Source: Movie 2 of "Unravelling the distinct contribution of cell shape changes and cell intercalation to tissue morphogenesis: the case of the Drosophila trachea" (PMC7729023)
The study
The authors examine how cell shape changes and cell intercalation (cells exchanging positions as they remodel their junctions) relate to each other while the dorsal branches of the embryonic trachea form. They alter trafficking or actin regulators in tracheal cells and image fixed and living embryos.

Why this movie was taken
It is the live view of a dorsal branch whose tracheal cells express dominant-negative Rab5 (Rab5DN, which interferes with endocytosis) under btlGal4; a control movie is its counterpart. The genotype is inferred from the movie order and the text, as the caption says only "Movie 2". mCherryCAAX (magenta) marks tracheal cell membranes and outlines; EcadGFP (green) marks adherens junctions and is not restricted to the trachea. One panel, maximum-intensity projection of confocal z-stacks, 63x objective; the sample may have been recentred during filming. The printed clock, read as hh:mm:ss, runs from 00:00:50 to 00:29:10, about 50 s per frame (35 frames). Scale bar 10 µm.

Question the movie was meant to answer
How do cell junctions and cell outlines in the dorsal branch behave over time when Rab5 function is reduced?

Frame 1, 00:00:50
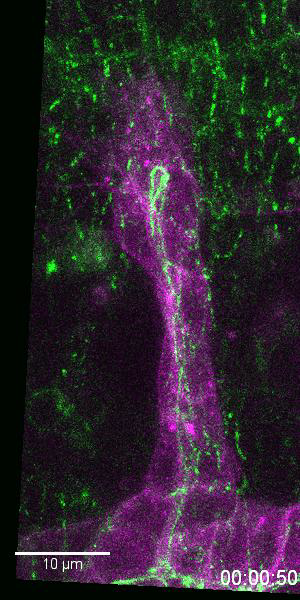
The dorsal branch is a thin epithelial tube growing from the dorsal trunk, the larger tube at its base, toward the dorsal midline. In wild-type embryos, tip cells migrate toward FGF and pull on the stalk cells behind them. Stalk cells that begin side by side then slide past each other, elongate and line up end to end. Each wraps around the lumen and seals onto itself, so paired intercellular junctions are replaced by single autocellular ones, with small junctional rings linking successive cells. This demands E-cadherin turnover, and Rab5 drives early endosomal trafficking, so Rab5DN tests whether endocytosis is needed to remodel junctions and cell shape together.

The branch is already well extended: mCherryCAAX outlines a stalk of roughly 35 µm and a broader tip that fades into fine protrusions. EcadGFP forms a narrow loop near the tip, probably the junction around the apical surface at the lumen's end. Along much of the stalk it runs as two closely spaced, broken lines, as expected where neighbouring cells still lie side by side. A more single line near the base could be autocellular, or two junctions merged by projection. Intercalation therefore looks incomplete, though one frame cannot show whether it is stalled. The scattered E-cadherin outside the branch belongs to other tissue, probably overlying epidermis.

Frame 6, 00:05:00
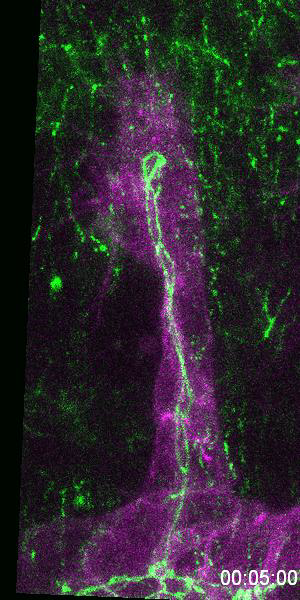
The stalk cells keep their paired arrangement over these four minutes, with no clear conversion of intercellular to autocellular junctions. Below the tip ring, EcadGFP now resolves into two nearly continuous lines that meet and part in elongated loops. Near the stalk base, a slender loop almost 6 µm long lies directly beneath a smaller one, and the two touch at a shared meeting point. Such loops are expected where neighbouring cells each cover part of the lumen's circumference. The lines were already partly visible at the start, so they probably sharpened because more of each junction came into focus, although added E-cadherin is possible. Between these upper and lower loops, the central stalk lines lie too close together to tell apposed pairs from single junctions.

The tip ring moves about 1.5 µm farther from the dorsal trunk, while the junctional node at the trunk stays put. This suggests slight elongation of the tube, though tilt could contribute. Beside the tip, a tracheal cell keeps its rounded flank around a dim oval, probably its nucleus, and from about 00:04:10 a thin mCherryCAAX process trails from it back toward the stalk. So far, junctions flex and extend without resolving, consistent with slowed remodelling under Rab5DN, but four minutes is too short to call it a block.

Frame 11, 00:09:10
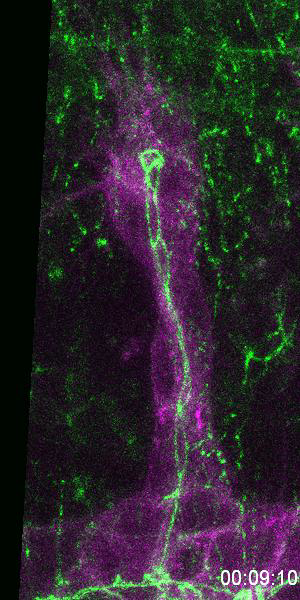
Two junction loops near the stalk base begin to separate while the tip cells keep up protrusive activity. The small loop above the basal loop opens into a clear triangle around 00:06:40, still touching its neighbour. By 00:09:10 it has narrowed and its lower corner has shifted tipward, leaving a short, bright EcadGFP stretch between the two loops. The basal loop's upper part also slims, though its two sides can still be partly separated below. A stretch where two junctions draw into one line is what local zipping toward an autocellular junction would look like. Rotation of the tube, or two lines too close to resolve, could look the same. Nearer the tip, the lines still meet and part around an open loop, so any junction exchange is confined to the lower stalk.

The tip ring becomes rounder, while its distance from the trunk grows only slightly. The long process that trailed back toward the stalk fades away, and by 00:09:10 another slender mCherryCAAX process reaches sideways from the tip, with fine protrusions still projecting dorsally. Actin-driven exploration, presumably FGF-guided, therefore continues with Rab5DN. Rab5DN may be slowing junction exchange more than tip motility.

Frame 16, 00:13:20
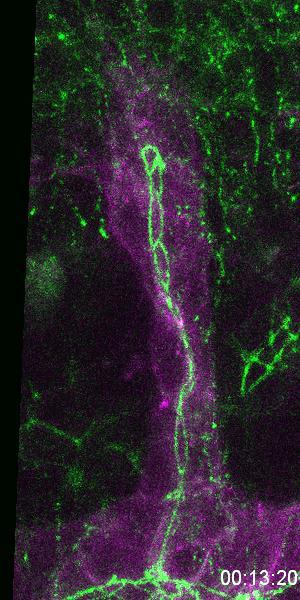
The gap between the two lower loops persists as a single-looking EcadGFP stretch about 2 µm long, although branch extension has nearly paused: the tip ring stays about the same distance from the dorsal trunk. The basal loop itself reopens, so its slimming was probably rotation or focus, yet the stretch above it does not split again. That makes a local step toward an autocellular junction more plausible, though two closely apposed junctions would look alike. The upper stalk cells still hold their paired junctions. Below the ring, EcadGFP outlines a clearer chain of loops; the junction where the two lines meet persists, and the loop beneath it opens wider, the opposite of collapse toward a single line.

The mid-stalk junctions bend more sharply, perhaps because the tube is slack or its cells pull unevenly. The tip ring narrows into a teardrop with a dense E-cadherin patch on one side, and the sideways process persists faintly. A mCherryCAAX spot brightens beside the mid-stalk bend, then fades. It could be a membrane compartment, but its link to Rab5DN is unproven. The E-cadherin mesh beside the branch lacks mCherryCAAX, so it belongs to non-tracheal cells.

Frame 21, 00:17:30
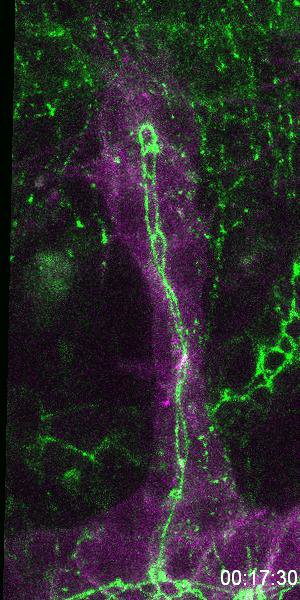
The branch lengthens again. The tip ring moves steadily about 2 µm away from the dorsal trunk while the junctional node at the trunk stays put. The mid-stalk bend straightens over the same minutes, so part of the gain is probably slack taken up as the tip cells pull. About 1 µm of it lies between the ring and the first meeting point of the EcadGFP lines, and the stalk's mCherryCAAX outline narrows slightly. The upper stalk cells therefore seem to stretch, although tilt could contribute.

The small loop at the bend also shifts tipward, showing clearly at about 00:15:00-00:15:50 before it narrows, while the foot of the basal loop stays in place. The single-looking stretch between them lengthens slightly to roughly 2-3 µm, as expected if the lower cells slide apart while their junctions draw together. Elsewhere exchange does not clearly follow: the loop below the meeting point slims but persists, the basal loop remains two-sided, and paired lines can be traced along parts of the mid-stalk. This fits Rab5DN slowing remodelling more than pulling.

A mCherryCAAX spot beside the mid-stalk lumen crosses the junction line, and another stays at the stalk's flank, so such membrane accumulations can last minutes.

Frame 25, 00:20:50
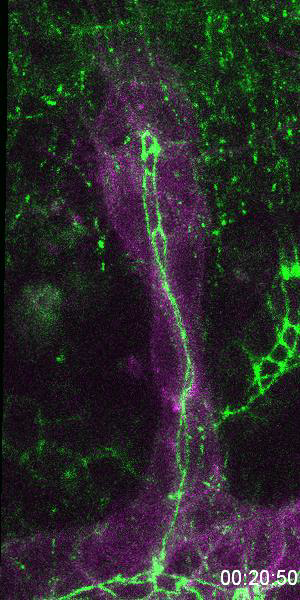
The branch gives back part of its last extension. The tip ring peaks near 00:18:20, then drifts roughly 1.5 µm back toward the dorsal trunk. Most of the loss is in the segment between the ring and the first meeting point of the EcadGFP lines, and the mid-stalk bend becomes rounder. The stalk's mCherryCAAX flank also bulges beside the bend, as expected if cells shorten and round up when tension drops. The fine processes at the tip's side fade by 00:20:50 as its outline smooths, so weaker tip pulling is plausible, though tilt or focus could contribute. The earlier lengthening of the upper stalk was therefore at least partly reversible stretch.

The lower stalk does not recoil with it. The two lower loops stay apart, joined by about 3 µm of single-looking EcadGFP, so the length gained there is kept, as junction exchange would predict. The small loop at the bend opens and narrows again, while the meeting point, the loop below it and the basal loop persist. With Rab5DN, the upper paired junctions probably stretch and relax, while any intercalation proceeds only locally. The membrane spot at the stalk's flank persists and ends closer to the junction line.

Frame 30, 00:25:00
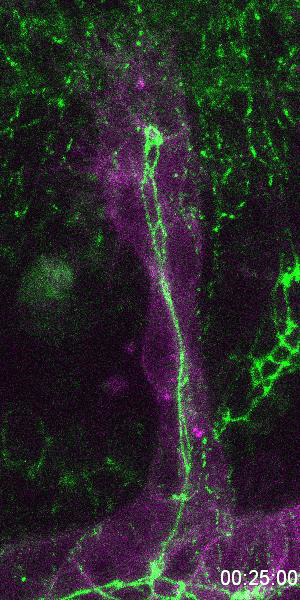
The branch roughly holds its length while its lower junctions keep rearranging: the tip ring ends less than 1 µm farther from the dorsal trunk, close to its wobble during the interval, so the earlier retraction has stopped. The mid-stalk bend gradually straightens, which suggests that slack is being taken up. Fine processes return along one side of the tip as its flank becomes ragged, so the tip cells have resumed exploring, and their pull may help tension the tube.

The single-looking EcadGFP stretch between the two lower loops lengthens to about 4 µm, mostly at the expense of the basal loop, which shortens from its upper end and slims. At 00:23:20 this stretch shows one clear peak of E-cadherin across much of its length, which favours local zipping, although a faint shoulder at 00:25:00 means a second junction may still run beside it. A stalk cell with a dim oval, probably its nucleus, bulges beside the stretch's upper end, and a persistent mCherryCAAX spot marks its basal border.

Just below the tip ring, the EcadGFP lines pinch together where a short cross-link already joined them. This could begin a junction contact, or reflect rotation. Another mCherryCAAX spot appears near the stalk base and lasts about three minutes; defective endosomal trafficking could explain it, but the membrane marker cannot establish it.

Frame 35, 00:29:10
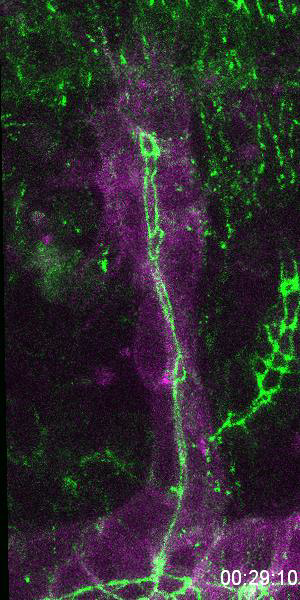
The branch shortens again, as the tip ring drifts roughly 1 µm toward the dorsal trunk, mostly after 00:25:50. Yet the tip cells extend a slender process dorsally from about 00:27:30, and others trail from the tip's flank, so protrusive activity does not guarantee a net pull on the stalk. Elastic recoil or tube rotation could explain the shortening.

The lower stalk keeps its gain. The small loop at the kink opens clearly again from 00:26:40, as it had near 00:06:40, but it now sits well tipward of the basal loop instead of touching it. About 4-5 µm of mostly single-looking EcadGFP separates them by 00:27:30, and the basal border of the cell beside the kink, with its bright mCherryCAAX spot, has shifted tipward too. Together these fit one cell sliding past another and leaving an autocellular stretch with a small ring, although projection could hide a second line. The basal loop's sides then merge into one diffuse band, which could continue this closure or be loss of focus.

The lines below the tip ring separate again, so the earlier pinch there was probably not a lasting new contact. Over 28 minutes, the upper stalk remains paired while the lower stalk probably remodels in one place. In the companion movie taken as control, a branch of similar length is mostly single lines joined by small rings, which fits delayed rather than abolished remodelling under Rab5DN.

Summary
A dorsal branch elongates when tip cells pull on stalk cells. In wild type, these cells intercalate and replace paired intercellular junctions with autocellular ones. Rab5DN, if the inferred genotype is right, impairs the early endocytosis that can supply E-cadherin turnover.

The branch begins already extended at 00:00:50. EcadGFP forms a ring near the tip and looped or closely paired lines along much of the stalk. The branch lengthens modestly to 00:09:10, pauses by 00:13:20 and stretches to its longest near 00:18:20. It then recoils by 00:20:50, roughly holds to 00:25:00 and shortens again, ending only about 3 µm longer. The loop chain below the tip persists through these swings. In the lower stalk, two loops that touch at 00:05:00 move apart and are joined by about 4-5 µm of single-looking EcadGFP by 00:27:30. Tip cells extend processes intermittently, including a dorsal one from about 00:27:30. The upper stalk therefore stretches and relaxes with paired junctions, while the lower stalk probably remodels locally and keeps its gain. Projection limits this reading.

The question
The movie answers partly. Junction remodelling is incomplete but not clearly absent. The chain of loops below the tip, resolved at 00:09:10, is still present at 00:29:10. Lower down, the stretch between the small loop and the basal loop grows to about 2 µm by 00:13:20 and about 4 µm by 00:25:00. It is probably a zipping autocellular junction, although two unresolved lines cannot be excluded. Cell outlines stay dynamic: the stalk narrows during stretch (00:17:30), its flank bulges by 00:20:50 and tip processes come and go. Much of this shape change has no matching junction exchange in the upper stalk. In the companion movie with the same markers, taken as control, a branch of similar length near 01:30 is mostly single lines joined by small rings. This fits delayed intercalation with Rab5DN, with elongation partly uncoupled from it. One branch per condition, uncertain staging and 28 minutes cannot establish how much Rab5DN slows remodelling.

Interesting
First, lasting elongation is local. The distance between the lower ends of the small loop and the basal loop grows from about 6 to 9 µm, nearly all of the net gain, and survives both recoils. The segment just below the tip ring swings by about 1 µm, and the trunk-to-spur segment stays at 8-9 µm. Confidence is moderate; local tilt could distort lengths. Three-dimensional segment tracking and laser cuts at each level would test it.

Second, the small loop at the mid-stalk bend is present early (clear at 00:06:40) and again from 00:26:40. It could be the small junctional ring linking successive cells, as in the control, or a small apical face. Confidence is moderate that it is one lasting structure, low on its identity. Single-cell labelling with an apical marker would distinguish these.

Third, a mCherryCAAX spot stays at the basal border of the stalk cell beside the kink through most of the movie. It could be a stalled endocytic compartment or folded membrane at a cell boundary. The control stalk also carries bright membrane spots, so a link to Rab5DN is weak. Confidence is low. Rab5, Rab7 and dextran-uptake markers, with spot counts in both genotypes, would test it.

